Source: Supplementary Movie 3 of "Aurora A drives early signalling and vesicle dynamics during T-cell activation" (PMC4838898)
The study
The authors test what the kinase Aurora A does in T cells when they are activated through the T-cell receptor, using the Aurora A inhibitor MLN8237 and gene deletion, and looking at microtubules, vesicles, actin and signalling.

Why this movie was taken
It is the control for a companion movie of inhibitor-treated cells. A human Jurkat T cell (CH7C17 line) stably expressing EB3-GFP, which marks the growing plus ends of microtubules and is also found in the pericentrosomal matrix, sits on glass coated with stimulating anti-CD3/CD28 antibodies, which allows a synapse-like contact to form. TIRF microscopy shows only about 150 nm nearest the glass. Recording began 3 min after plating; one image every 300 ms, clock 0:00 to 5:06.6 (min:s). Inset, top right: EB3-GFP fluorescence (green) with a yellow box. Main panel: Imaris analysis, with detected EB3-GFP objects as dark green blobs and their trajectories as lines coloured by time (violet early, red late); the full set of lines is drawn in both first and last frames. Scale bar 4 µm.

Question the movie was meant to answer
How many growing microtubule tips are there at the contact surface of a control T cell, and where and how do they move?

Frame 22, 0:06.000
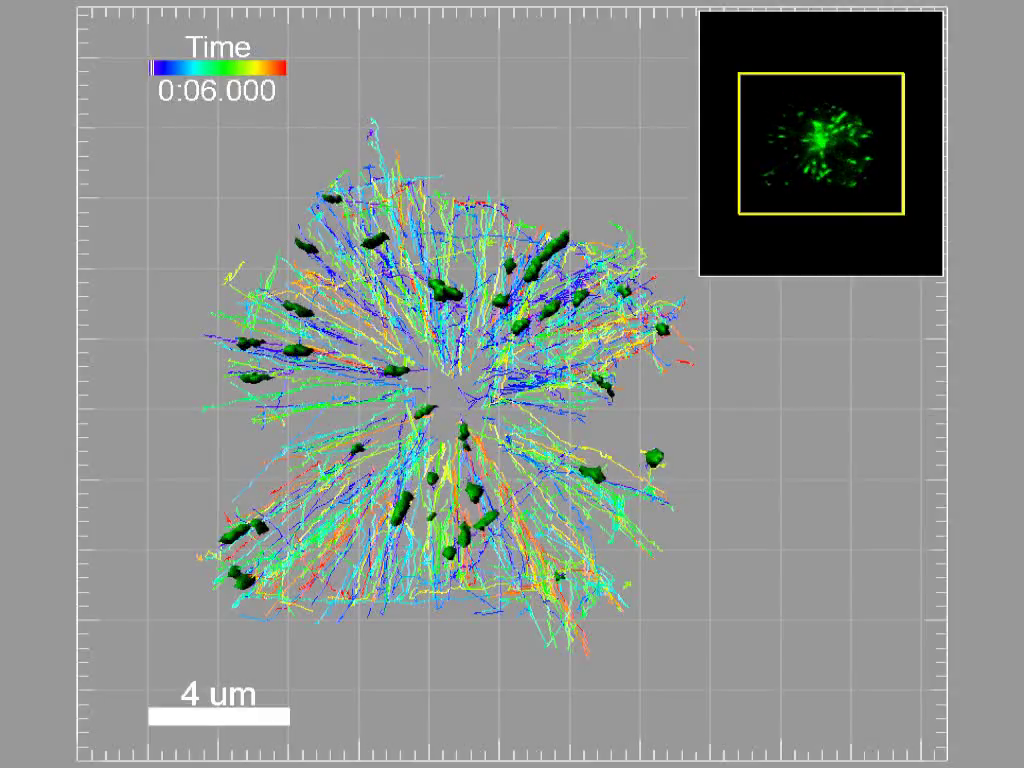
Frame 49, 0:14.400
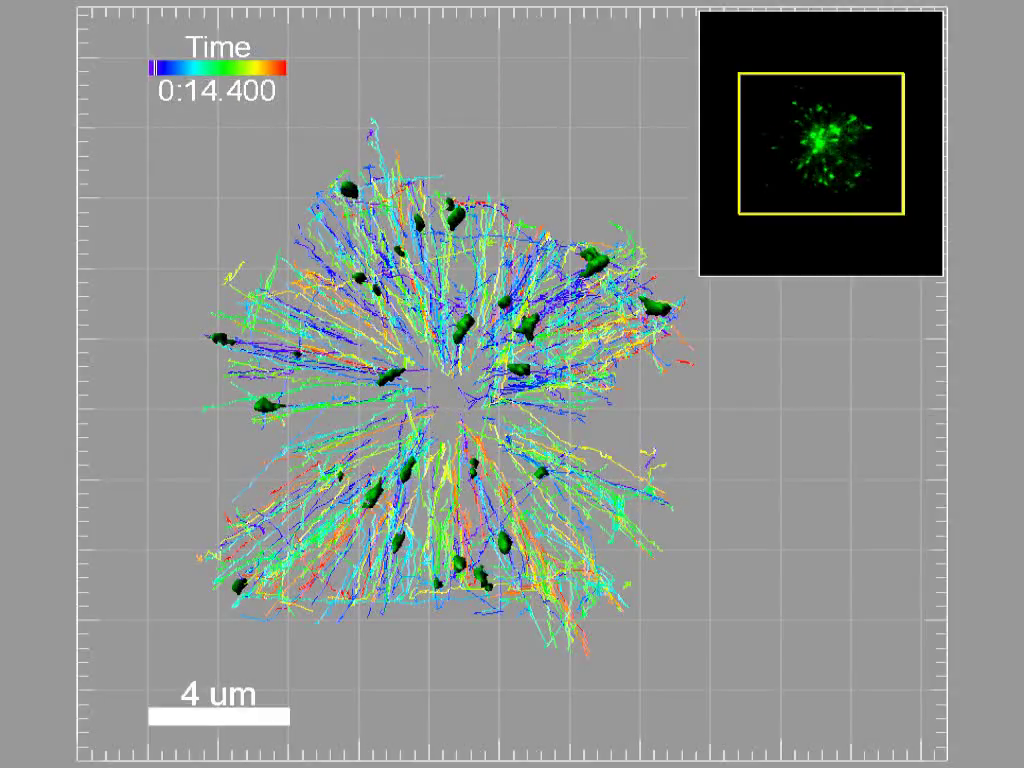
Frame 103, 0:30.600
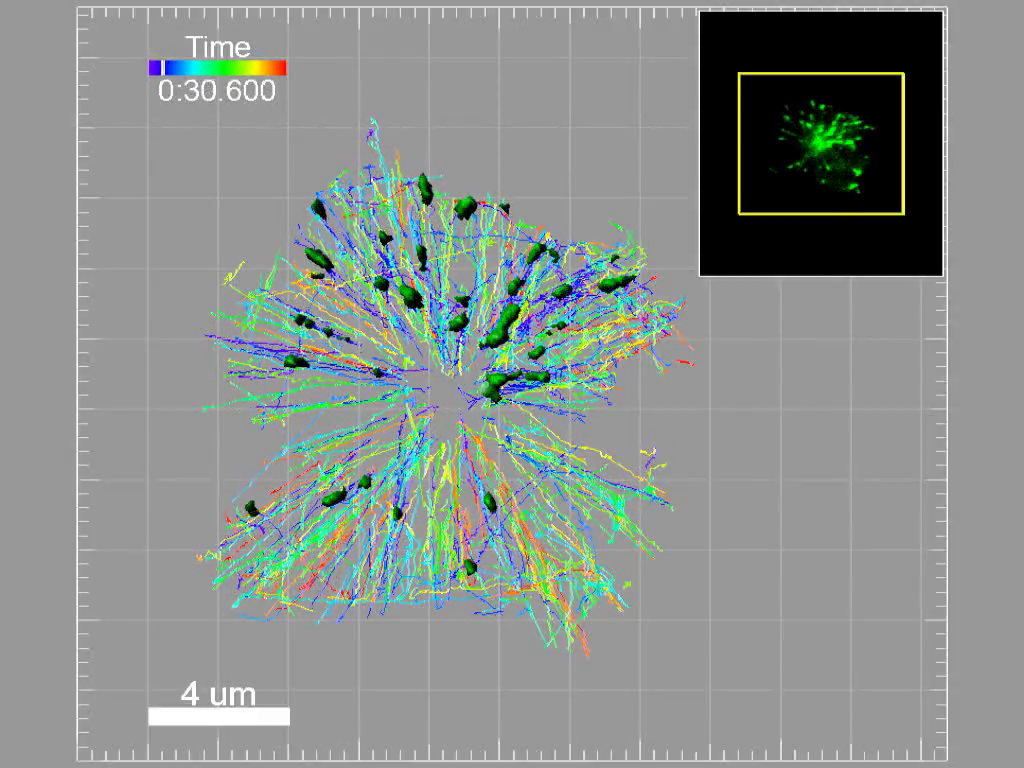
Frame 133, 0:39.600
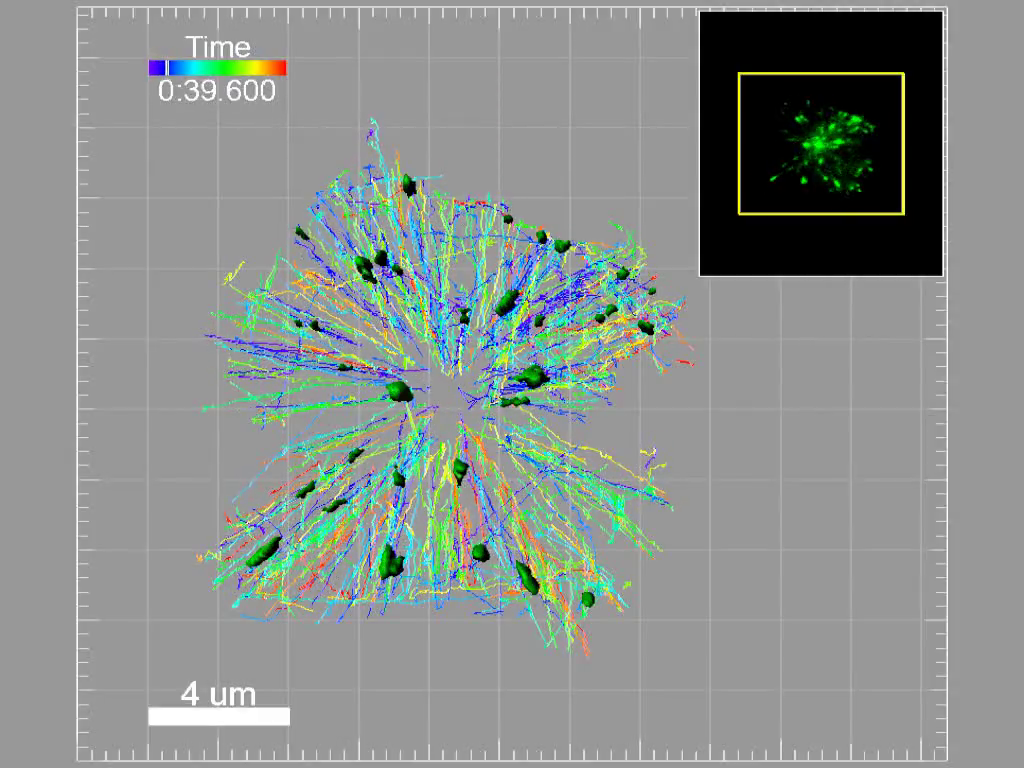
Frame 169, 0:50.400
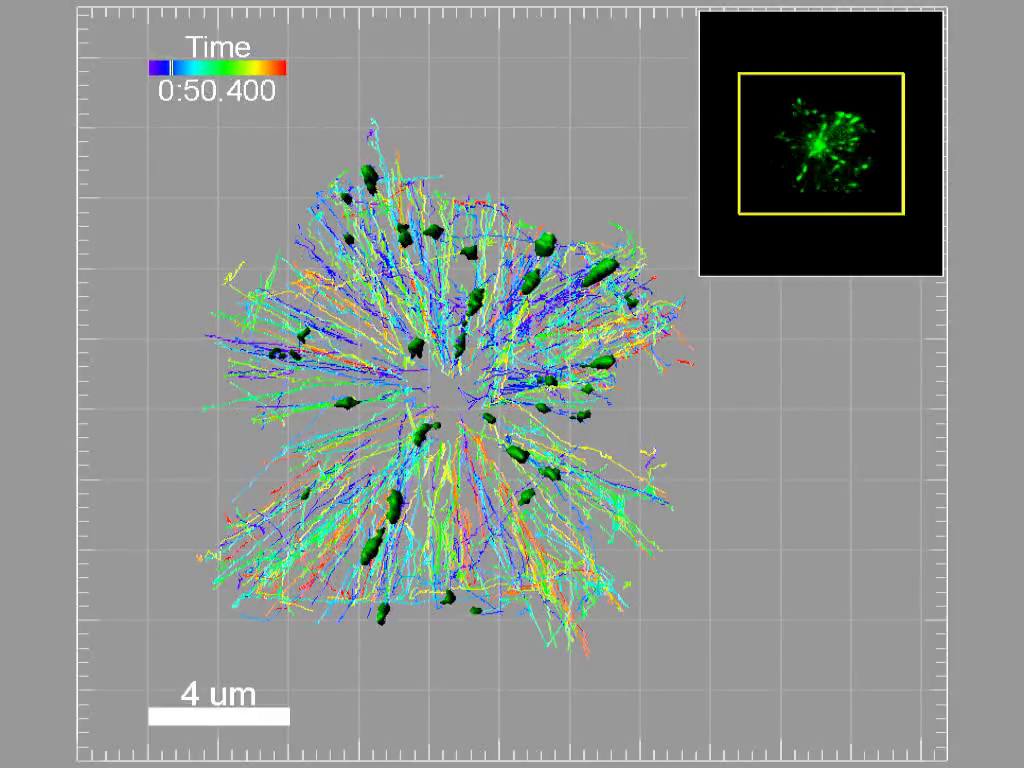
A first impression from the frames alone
The centrosome moves about 1 µm across the contact, away from the crowded side, as the growing array evens out. Seen: the bright EB3 focus moves roughly 1 µm between about 0:18 and 0:45 (about 0.04 µm/s), while stationary margin spots keep their places, so stage drift does not explain it. It then stays within about half a micrometre. During the shift, detected tips first pile up on the side it leaves (about 0:23-0:32) and then recover on the side it approaches (by 0:40). Known: T-cell centrosomes move parallel to the contact toward its middle. Inference: the lopsided growth may cause the move (pushing from the crowded side), result from it (tilt of the moving centrosome), or share a cause such as dynein pulling. The order in time, crowding then re-centring, is not in the background.

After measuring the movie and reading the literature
T-cell microtubule hub settles toward the contact's middle
In one activated T cell, the bright patch at the hub of the microtubules shifts by about half a micrometre in 27 seconds, toward the middle of its contact with the glass, but part of this is the patch changing shape, and crowding of growing tips is not shown to come first.

The movie shows growing microtubule ends leaving a bright EB3 patch, taken to mark the centrosome of a T cell on stimulating glass. The first reader saw the patch move about 1 µm between 0:18 and 0:45 away from a side crowded with tips, with crowding first. This is 1 episode in 1 cell.

Two tests came out short. The point from which comets diverge, independent of brightness, shifts 0.43 µm the same way, but its interval includes zero. And for tip counts movement, if anything, leads asymmetry; no lag is significant. A centrin label, more cells and dynein inhibition cannot be tried here.

What is seen: the brightest core moves 0.56 µm from 18 to 45 s and about 1.1 µm in the first 100 s, while the pattern outside it stays within 2 pixels. Stage drift is excluded. The distance from core to middle of the footprint falls from 1.07 to 0.41 µm, then stays at 0.45-0.63. Part of the step is reshaping: until about 36 s the patch is stretched upward, then its upper edge drops 7 pixels while the lower edge holds. The lower edge follows until 78 s, which favours some true movement, but later returns. Displacements as large occur later (maximum 0.57 µm in 27 s), including a return upward of about 0.7 µm.

Tips are lopsided from the first frame (16 above, 6 below), even at 12 s, lopsided again at 28 s and even at 40 s. In favour of pushing, both larger shifts (2 of 2) go away from the more crowded side, and the zero-lag correlation has that sign. Against it, a similar excess at 110-180 s goes with almost no movement, and the intensity measure after 75 s has the opposite sign. Cause is untested.

No other movie gives a clean repeat. In s6 the focus moves far, but movement of the whole cell is not excluded; in s2 the control focus is nearly still and the inhibited one wanders; s5 and s7 have no usable focus.

The paper measures tip numbers, growth speed and closeness of the centrosome to the contact, not lateral motion over time. Centring parallel to the contact is known in Jurkat cells on the same antibodies (PMC6261991); only this time course beside sector counts is left as new.

My reading: ordinary centring mixed with a reshaping patch (60%); centrosome nearly still (35%). Interest is low.

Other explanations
POSITION.
1. Centrosome nearly still, only the EB3 patch changes: 0.35. For: upper edge jumps while the lower stays at 140 px at 30-36 s, FWHM 24 to 17, convergence not significant. Against: core and lower edge go on moving after compaction, to about 80-100 s.
2. Stage drift or depth/tilt artefact: 0.05. Drift excluded; tilt in the TIRF field not tested.

CAUSE, if it moved (untested).
3. Pushing from the crowded side: about 0.1. For: 2 of 2 larger shifts go away from the more crowded side (upper at 28-36 s; lower at 245-290 s, 4-7 upper vs 9-10 lower, as the core goes up), and zero-lag correlation of asymmetry with velocity has that sign (r 0.34-0.49 overall, 0.15-0.30 after 75 s). Against: no lag significant (p 0.05-0.22); for tips the best lag has velocity leading by 11-17 s; intensity after 75 s gives the opposite sign (r -0.52 to -0.68, asymmetry leading 20 s); similar lower excess at 110-180 s with only about 1 px movement; lopsided from the first frame.
4. Asymmetry as a consequence of movement: the non-significant lags lean this way (one p 0.052); not shown.
5. Dynein pulling, actin flow: no test possible here.

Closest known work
NEAREST: PMC6261991 (opened in passages). Same: Jurkat on anti-CD3/CD28 glass; MTOC repositioning split into perpendicular and parallel parts, with centring of the parallel part; dynein pulling proposed. Differs: scores the fraction of cells centred after 20 min, no time course against tips per sector. Left as new: only the sub-micrometre time course beside sector counts, in 1 cell.
PMC7817182 (opened in passages): fluctuating microtubule numbers from opposite sides give a force asymmetry that starts polarization; Jurkat and modelling. Differs: movement past the nucleus to the synapse.
PMC2586653 (opened in passages): central or eccentric Jurkat centrosomes predicted from microtubule length; no live tip asymmetry in the passages read.
Abstracts only: PMC7348834 (centring mainly by pulling), PMC3708132, PMC6608937.

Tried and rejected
Peak of the smoothed inset per frame: contaminated by comets near the centre; replaced by low-percentile windows and a high-threshold core, which is still contaminated at 6-18 s. Convergence in short windows: too noisy (errors 5-24 px), pooled, still not significant. Cross-correlation of asymmetry with velocity: 8 variants, none significant after phase randomization. First s6 crop clipped the focus and its drift search hit the edge; repeated larger, footprint limits noisy. Display near saturation (core 230-255), limiting peak precision. Automatic tip counts fall with overall dimming (26 to 15 per frame), so late sector counts are weaker.

